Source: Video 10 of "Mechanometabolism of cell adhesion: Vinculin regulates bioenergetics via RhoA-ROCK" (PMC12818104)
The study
The authors remove vinculin, a focal adhesion protein that connects the actin cytoskeleton to cell-matrix adhesions, from MDA-MB-231 human breast adenocarcinoma cells, and examine energy metabolism, migration, cell shape and protrusions.

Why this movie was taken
It is one of a set of four comparing parental and vinculin-knockout (CRISPR/Cas9) cells, each with vehicle (deionized water) or with Y-27632, an inhibitor of Rho kinase (ROCK). This one shows knockout cells on a 2D surface in complete medium, already treated with 20 µM Y-27632 for 20 h before filming; the drug is not added during the movie. It is a single phase-contrast panel with no fluorescent marker, taken with a 10×/0.3 NA objective on an inverted microscope at 37°C and 5% CO2. Frames are about 4 s apart; the printed clock runs from 0 to 298 s. Scale bar (white, bottom right) 100 µm.

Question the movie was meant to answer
What shapes do vinculin-knockout cells have after ROCK inhibitor treatment, and how do their edges and protrusions behave over about five minutes?

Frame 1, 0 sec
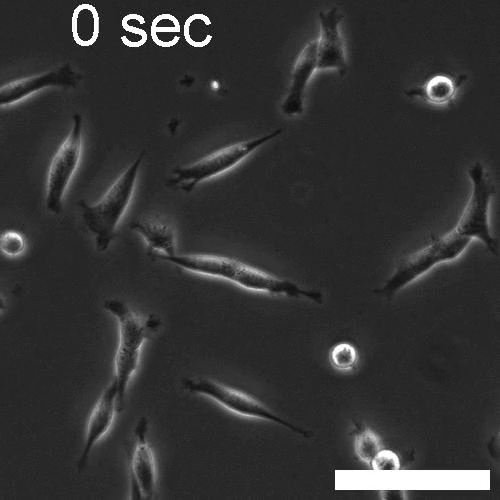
These MDA-MB-231 breast cancer cells lack vinculin, which normally binds talin and actin and so helps transmit actomyosin pull to integrin adhesions. Cell shape depends on a balance: Arp2/3- and formin-driven actin assembly pushes the edge out, adhesions hold it, and myosin II contraction rounds the cell body and retracts its rear. ROCK sustains that contraction by promoting myosin light chain phosphorylation, directly and by inhibiting myosin phosphatase. After 20 h in Y-27632, contractility should be low, so the movie asks what shapes and edge behavior remain when both the adhesion link and ROCK-driven tension are reduced.

Most cells are attached and strongly elongated, many about 60–110 µm long. Several are polarized, with a thin, tapering process at one end, probably a tail that low contractility retracts poorly, and a broader or forked end with small dark lobes, probably protrusive lamellae. A few cells are round and phase-bright, so thick and poorly spread; one, at upper right, keeps thin processes on the substrate, so it is still partly anchored. They could be weakly adherent, mitotic or dying. No obvious blebs stand out, but a single frame cannot show edge dynamics, nor whether the drug or the knockout produced these shapes.

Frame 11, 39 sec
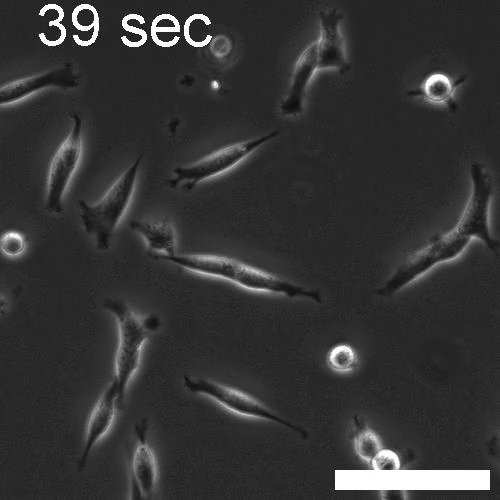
The cells keep remodeling their ends while their bodies stay almost in place, so actin assembly and adhesion turnover remain active with ROCK inhibited and vinculin gone. The central spindle cell draws in its thin tail tip by roughly 3 µm, while its broader end changes outline without a clear net advance. The lower spindle's tail pulls back by only about 1 µm, as the small foot at its tip bends and becomes denser. This qualifies my earlier suggestion: these tails can still shorten, at least at the tip. Release of weak adhesions and elastic recoil could do this, as could residual myosin II activity through a kinase such as MLCK. MRCK is a weaker candidate, because Y-27632 also inhibits purified MRCKα and MRCKβ at submicromolar doses (PMC3176812).

In the T-shaped cell, one upper lobe becomes more compact and dark while the other thins, so neighboring protrusions on one cell behave independently. The anchored round cell at upper right now has a distinct third process, so it can still extend its edge and is probably alive. Whether it is beginning to respread is unclear. No blebbing is evident.

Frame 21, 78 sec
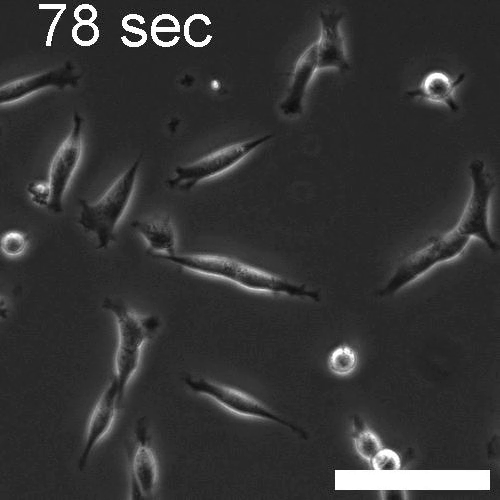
The attached cells keep remodeling their ends without obvious body translocation, consistent with local actin assembly and adhesion turnover outpacing whole-cell movement. The central spindle cell shortens its thin tail by another 4–5 µm, so its retraction continues and speeds up despite ROCK inhibition, while its forked opposite end rearranges its prongs without clear advance. The lower spindle's tail now holds nearly steady, so tail release differs between cells. In the T-shaped cell, the compact dark lobe stays dark but starts to lose its rounded outline, so it is still remodeling rather than settled.

The lobed body now beside the left spindle cell is not its bleb: it drifted in from above at several µm/s, far faster than crawling, passed over that cell, came into focus and slowed beside it. It is probably a floating dying cell or fragment settling; adhesion is unproven. The anchored round cell keeps its processes but shows no respreading.

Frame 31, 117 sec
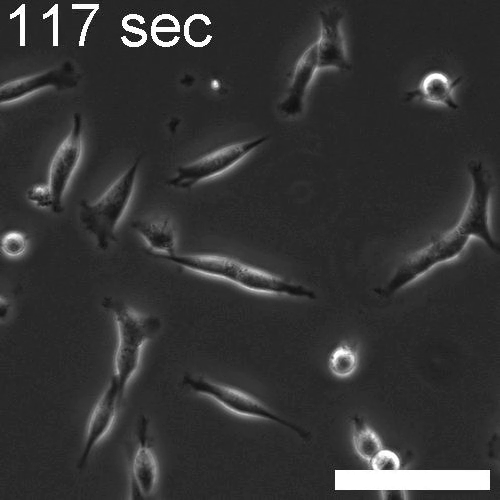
The cells are still reshaping their ends in place, and extension and retraction now run side by side in different cells, as expected if each end balances actin assembly against adhesion release locally. The central spindle cell draws its tail in by another 4–5 µm, its third interval of shortening, at nearly 7 µm/min, while its body barely shifts. The long spindle below it pulls back its distal end by about 3 µm and loses several side spikes. Meanwhile the lower cell of the right-hand pair re-extends a small foot by 1–2 µm, back toward where it reached at the start, so this gain repeats earlier ground.

Edges also switch form: the upper-left cell's forked end fills in to a broad lobe, and the T-shaped cell's compact side lobe becomes wider and fainter, so it has probably spread thin. Such webbing suggests branched, Arp2/3-type actin assembly, though phase contrast cannot identify it.

The anchored round cell's upper process thins and shortens, arguing against respreading so far. The isolated round cell in the lower field shows a faint projection, so it may not be inert.

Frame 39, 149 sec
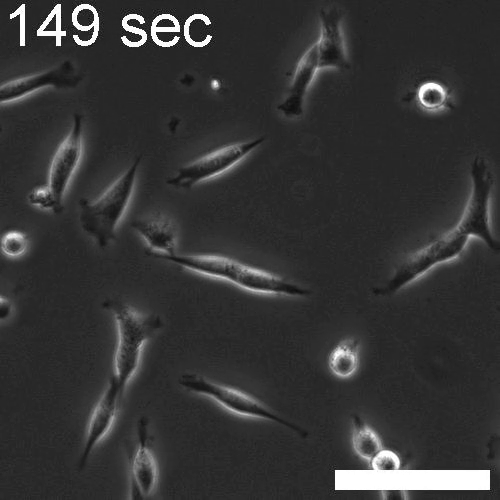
The anchored round cell at upper right appears to have lost part of its grip. Its upper process shortens by roughly 8 µm while the other two nearly keep their far tips in place, and the body shifts 6–7 µm away from the retracting process. Most of this comes in the last 20 s and begins with a jump of about 3 µm within 4 s. A taut process releasing its adhesion, with the remaining anchors pulling the body over, would explain this abrupt start; residual contraction or fluid drag on a loosely held cell could contribute. The rounder body strengthens the case against respreading.

Tail withdrawal continues in the central spindle cell but slows to about 2 µm. The long spindle's distal end gives way faster, drawing in 4–6 µm, mostly before 135 s, so two tails release on different schedules. The lower spindle's blunt end exchanges its fork for a straight lobe with a thin sheet beside it that is edged by a dark rim, probably a ruffle, yet it gains no more than 1 µm and its tail tip barely moves. The isolated round cell's projection has become a broader, uneven cap, supporting active edge remodeling; ruffling and blebbing cannot be separated here.

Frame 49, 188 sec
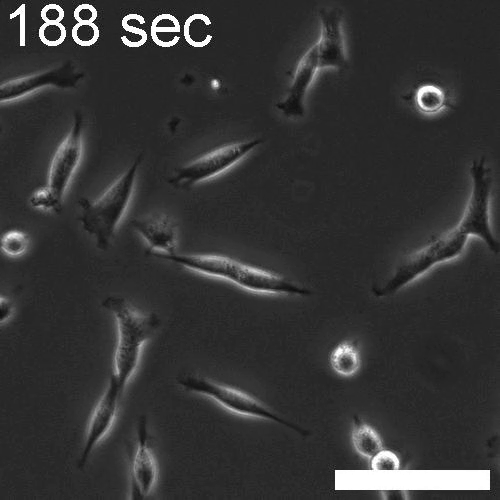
Edge turnover continues, but the balance shifts between cells, so tail withdrawal runs on a separate schedule in each cell, as expected if local adhesion release sets the pace. The central spindle cell still shortens its tail, by about 2 µm, well below its earlier rate, while the long spindle's distal tip stops withdrawing and firms up into a thin, dark end. The lower spindle nearly holds both ends while the outline of its blunt end keeps changing.

Protrusions also change form in place. The thin foot of the lower cell in the right-hand pair becomes a darker, rounded end, probably by ruffling or folding back, and its partner's upper end now shows more distinct spikes. The upper-left cell's broad lobe sends out spikes again, but the sheet behind them stays filled, so spikes now grow from a spread lamella instead of replacing it.

The isolated round cell's cap shrinks but is not yet gone, so that protrusion has not led to spreading. The anchored round cell drifts about 2 µm farther while its two side processes persist, consistent with continued relaxation toward its remaining anchors.

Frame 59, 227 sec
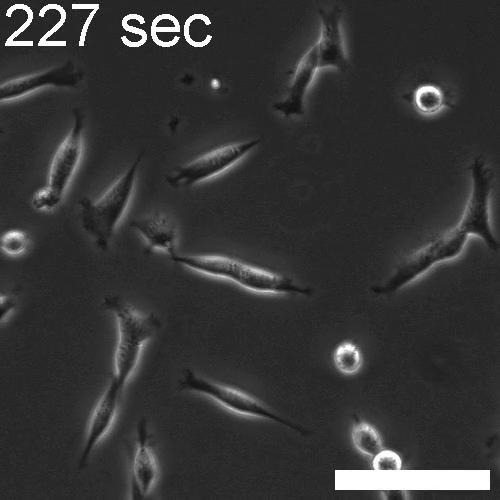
The largest event is release at the long spindle's thin left process. The process had extended past the neighbouring lobed cell, and it now ends near that cell's lower edge, about 15 µm shorter. It retracts by roughly 6 µm in the first 8 s and then ever more slowly, with the time course expected of elastic recoil after adhesions fail, which needs no ROCK. Residual myosin II or the neighbour's contact could contribute. The cell's opposite tip holds, but regains short side spikes and a darker, more sculpted neck. The body hardly shifts, so loss of an anchor does not yet amount to translocation.

Elsewhere, protrusive ends again switch form: the lower spindle's blunt end becomes forked, the T-shaped cell's upper-left lobe narrows, and the right-hand pair's lower foot flattens out again without clear advance. The central spindle's tail shortens by only about 2 µm.

The isolated round cell loses its remaining cap and shifts about 2 µm, consistent with weak attachment. The lobed body beside the left spindle becomes more compact, and whether it is adhering remains unclear.

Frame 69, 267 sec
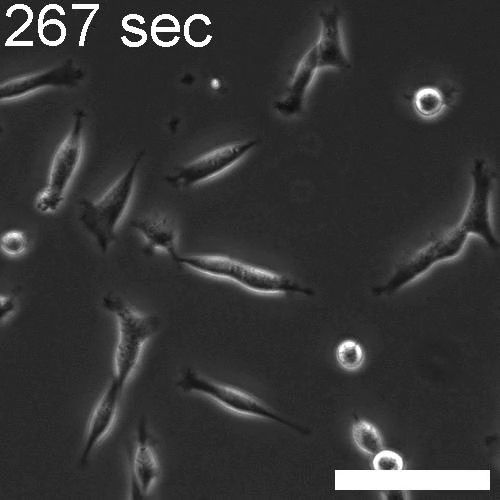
Adhesion release and local protrusion continue at separate sites, and neither yet carries a spread cell's body far. After its large release, the long spindle draws in by another 3–4 µm where it meets the lobed neighbour. The thin strand between them is most likely the neighbour's own process, which has crossed the spindle since the start. It is now pulled oblique as the spindle's end withdraws, so the two cells appear to be attached there. The spindle's opposite tip meanwhile advances by about 2 µm, so it is protruding again at one end while retracting at the other. The central spindle's tail has stopped shortening, so its long withdrawal has come to rest.

Protrusive ends keep changing form: the T-shaped cell's upper-left lobe becomes compact and dark again while its right lobe fades, and the upper pair's lower foot loses its spikes and rounds up. The triangular cell extends its lower tip by about 2 µm, so assembly can still win locally.

Both round cells shift 2–3 µm. The anchored one keeps its left process, but its lower right one is no longer visible, while a small new protrusion begins above it. The lobed body now lies closer against the left spindle's end, consistent with contact, but adhesion or uptake cannot be inferred.

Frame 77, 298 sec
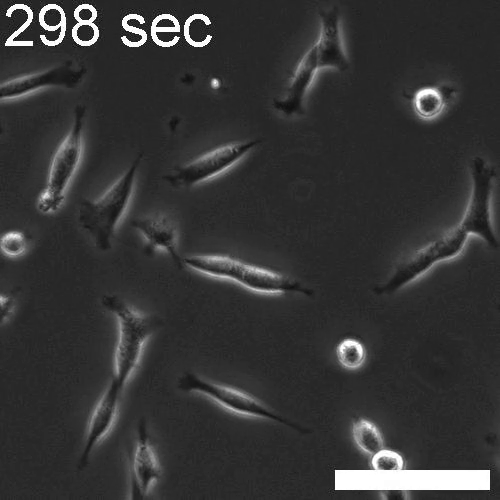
The balance tips toward extension at several ends, while the spread cells' bodies stay almost in place. The central spindle's tail, already at rest, puts out a faint tip of 1–3 µm, so its long withdrawal was not a fixed rear retraction. The left spindle's upper end pushes out about 2 µm and broadens into a fan. The triangular cell instead gives back its recent gain, its lower tip blunting as a side edge fills in. The lower spindle's fork smooths into a rounded lobe while its tail holds.

The long spindle's left end withdraws by about 4 µm more and parts from the neighbour's process at about 280 s. That process stays with the lobed neighbour and continues beyond the break, confirming that it is not the spindle's retraction fiber; the contact between the two cells has probably failed. The anchored round cell spreads a dark, fan-like protrusion several µm long on the side where its upper process was lost, so it can still form a lamella, though its body does not respread.

Over five minutes, these cells keep elongated shapes and dynamic edges, probably through ongoing actin assembly and adhesion turnover despite ROCK inhibition, with little net migration. Separating the contributions of vinculin loss and ROCK inhibition requires the companion movies.

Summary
In adherent cells, actin assembly pushes edges outward, adhesions hold them, and myosin II contraction rounds the body and retracts the rear. These cells lack vinculin, which links adhesions to actin, and had 20 h of ROCK inhibition, so force transmission and contractility should both be reduced. Even so, most were attached, elongated and actively remodeling their ends.

The central spindle withdrew its tail about 17 µm by 227 s, fastest before 117 s, while its opposite end barely advanced; it then held and regained a faint tip by 298 s. The long spindle drew in its distal tip 8–9 µm by 149 s, regaining about 2 µm by 267 s, and lost about 15 µm at its other end between 188 and 227 s. It therefore shortened from both ends, with little body movement. Blunt ends meanwhile switched between spiky, webbed and compact forms within about 40–80 s.

The anchored round cell gained a third process by 39 s, lost much of its upper one by 149 s, and shifted about 11 µm overall without respreading, though it formed a small new lamella by 298 s. Adhesion release with elastic recoil or residual contraction probably explains these retractions.

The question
The movie answers this well for shape and partly for edges. Most cells are spindles or triangular or T-shaped cells, often with a tapering tail and a broader or forked end, from 0 to 298 s; a minority are round and thick. Edges are dynamic but local: tails shorten on separate schedules (0–227 s), lobes and spikes interconvert, and some tips re-extend (267 and 298 s). Bodies of spread cells hardly move. Sustained blebbing is not evident, but at 10×, ruffles, small blebs and thin lamellae are hard to separate.

In the companion movies, vehicle-treated knockout cells are mostly compact and rounded with restless dark lobes, whereas parental cells are spread with either treatment, more thinly and often with long tails after the drug. ROCK activity thus probably keeps knockout cells round, though this rests on one field per condition.

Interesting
1. Tails retract without matching front advance, so two spindles shorten. Stored elastic tension could drive this, as could myosin II activated by MLCK. MRCK is less likely, because Y-27632 also inhibits it in vitro (PMC3176812). I am confident of the shortening, but not of its cause. Adding blebbistatin or MLCK inhibitors while imaging myosin light chain phosphorylation and paxillin would test it.

2. A lobed body, absent at 0 s, lies beside the left spindle by 78 s and overlaps its lower end by 298 s, after moving about 6 µm. It could be a dying cell or fragment being captured, perhaps before engulfment. Contact is likely, but adhesion and uptake are unproven. Annexin V, a pH-sensitive dye and longer confocal imaging would distinguish these.

3. The long spindle's large release occurs where it meets a lobed neighbor. The neighbor's process is then pulled oblique until the two part at about 280 s. Contact might trigger adhesion release, as in contact inhibition of locomotion, or the cells may merely have stuck together. This is a guess from one event. Membrane labels in two colors with a cadherin or integrin marker would separate these, and release rates could be compared at contacting and free ends.

